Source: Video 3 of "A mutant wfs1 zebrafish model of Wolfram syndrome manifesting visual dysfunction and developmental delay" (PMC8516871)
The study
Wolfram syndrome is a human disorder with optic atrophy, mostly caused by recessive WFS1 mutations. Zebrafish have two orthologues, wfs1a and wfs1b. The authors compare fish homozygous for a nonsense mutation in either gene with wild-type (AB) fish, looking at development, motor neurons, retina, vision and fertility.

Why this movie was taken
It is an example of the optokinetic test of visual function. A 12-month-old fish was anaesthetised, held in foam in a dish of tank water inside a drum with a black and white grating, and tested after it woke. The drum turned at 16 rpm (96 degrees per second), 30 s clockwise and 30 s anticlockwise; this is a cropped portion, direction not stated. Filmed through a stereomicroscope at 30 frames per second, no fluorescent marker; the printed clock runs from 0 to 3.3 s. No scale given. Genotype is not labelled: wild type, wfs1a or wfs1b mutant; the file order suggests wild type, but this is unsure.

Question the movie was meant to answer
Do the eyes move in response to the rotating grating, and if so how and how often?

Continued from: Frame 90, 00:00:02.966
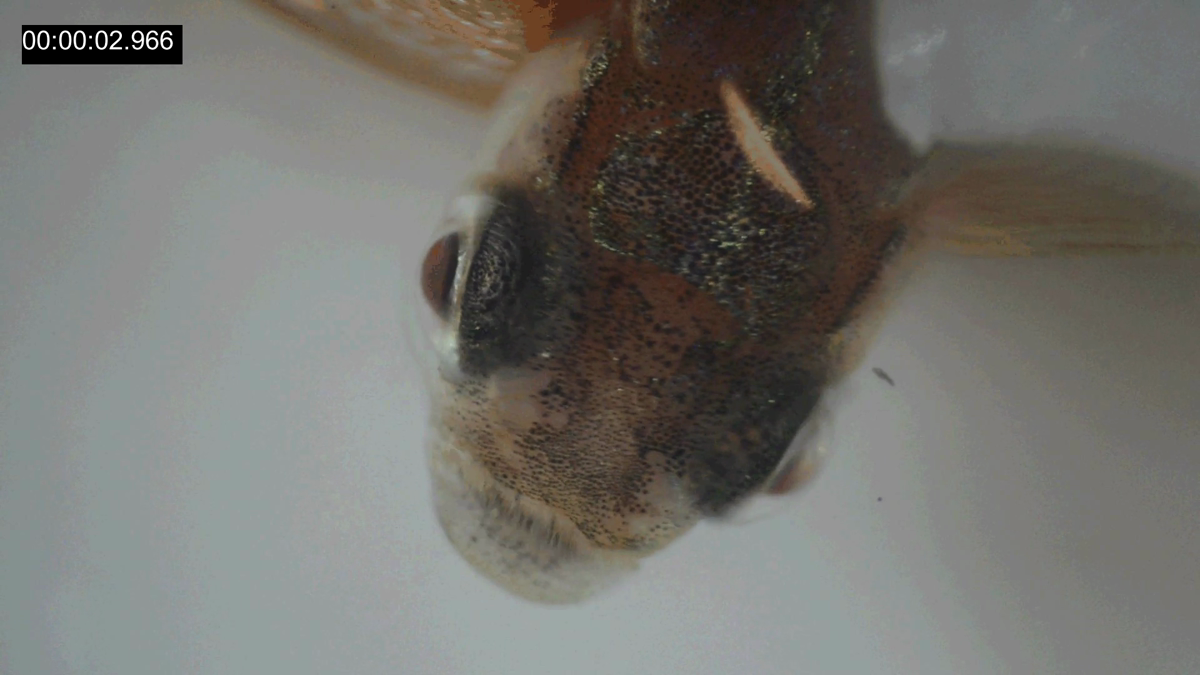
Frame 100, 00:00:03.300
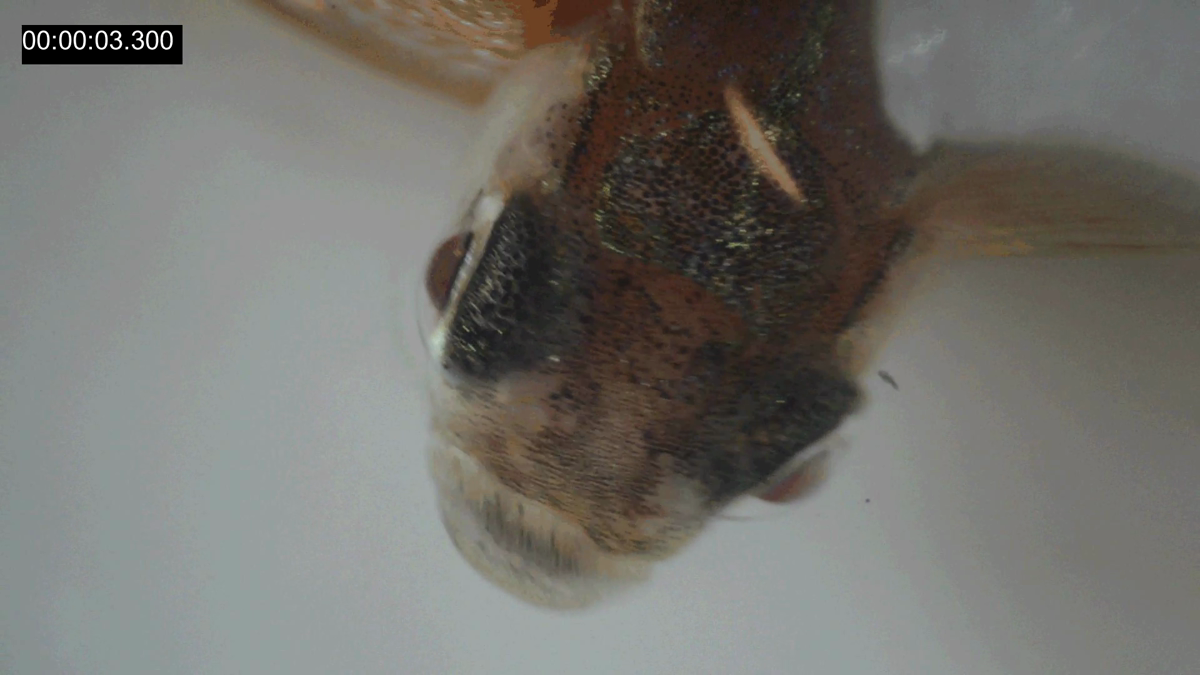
The fish finishes its eighth reset and begins a further slow phase. Both eyes move the last 3 to 4 degrees left by 3.000 s, then turn smoothly right by 14 to 16 degrees over the remaining 0.3 s. The clip ends during this drift. The right eye's tailward turn between 3.100 and 3.300 s, about 9 degrees, is spread over all six frames at 45 to 50 degrees per second.

It continues whether the head swings left or right, so a vestibulo-ocular reflex cannot explain it, although the drift is faster while the head turns left and slower while it turns right. Compensation for rocking is probably added to a steady visual drive.

Over the whole clip the eyes beat one way: slow right, quick left, eight times in 3.3 s. The right lateral and left medial rectus carry the slow phases, and the opposite pair carries the resets, so output in both horizontal directions works. The pattern strongly suggests that this fish sees and follows the grating, at about half its speed. Unknown drum direction and the missing stationary-drum period still prevent proof, and genotype cannot be read from it.

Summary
Whole-field motion is known to pass from the retina through the pretectum to the oculomotor and abducens neurons, which turn both eyes. Here a restrained adult shows sustained nystagmus. Both eyes drift together toward the fish's right at about 50 degrees per second, by 10 to 22 degrees, then snap back left by 11 to 23 degrees within one or two frames. Eight leftward resets occur, near 0.25, 0.60, 0.95, 1.43, 1.82, 2.20, 2.58 and 2.95 s, and no rightward quick phase was found. Nine slow phases are seen, the first and last cut off by the ends of the clip.

Separately, the jaw opens and closes and the head rocks at about 5.3 cycles per second. Restrained adult zebrafish ventilate at 1 to 6 Hz [PMC9587047], so this is probably breathing.

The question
Yes, the eyes move, and they do so in the manner of an optokinetic response: conjugate slow drift one way, quick resets the other, 0.33 to 0.47 s apart, or about 2.6 per second. Compare 1.000 with 1.400 s for a slow phase and 1.400 with 1.466 s for a reset. In larval zebrafish, slow phases follow the stimulus and conjugate fast phases reset the eyes [PMC7618497]. If the same holds here, the drum was turning toward the fish's right, clockwise seen from above, and the eyes followed at about half of its 96 degrees per second. Retina, optic nerve and motor pathways would then all be working well enough to drive the reflex.

The clip does not show the grating, its direction, a reversal or a stationary-drum control. Spontaneous nystagmus is known in some zebrafish mutants [PMC2717804], so the visual cause is strongly suggested and not proved. Genotype cannot be read. The two companion clips also drift right and reset left, with five and two resets in the same time; without genotype labels, that difference cannot be assigned to a gene.

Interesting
First, during slow phases the eyes turn faster within the head while it rocks left and slower while it rocks right, offsetting roughly two thirds of the small head turns. This could be vestibulo-ocular compensation, optokinetic feedback or passive inertia. Confidence is moderate for the effect and low for the cause. Rocking the fish in darkness and in a stationary drum would separate them.

Second, each reset usually spans two breathing rocks, and the longest slow phase, ending at 1.400 s, coincided with a delayed rock. The reset shifts from just before the leftmost head position to just after it, so tight locking is unlikely. This could be loose brainstem coupling or two similar rhythms by chance. Confidence is high for the timing and low for coupling. Changing drum speed should change reset rate without changing breathing if they are independent.

Third, the eyes' working range creeps several degrees toward the right over the clip, because later resets return them less far left. This could reflect a change in the reset threshold, a shift in orbital set point or a chance fluctuation. Confidence is moderate for the shift and low for the cause. Recording the full 30 s in each direction should show whether the creep continues and reverses with the drum.

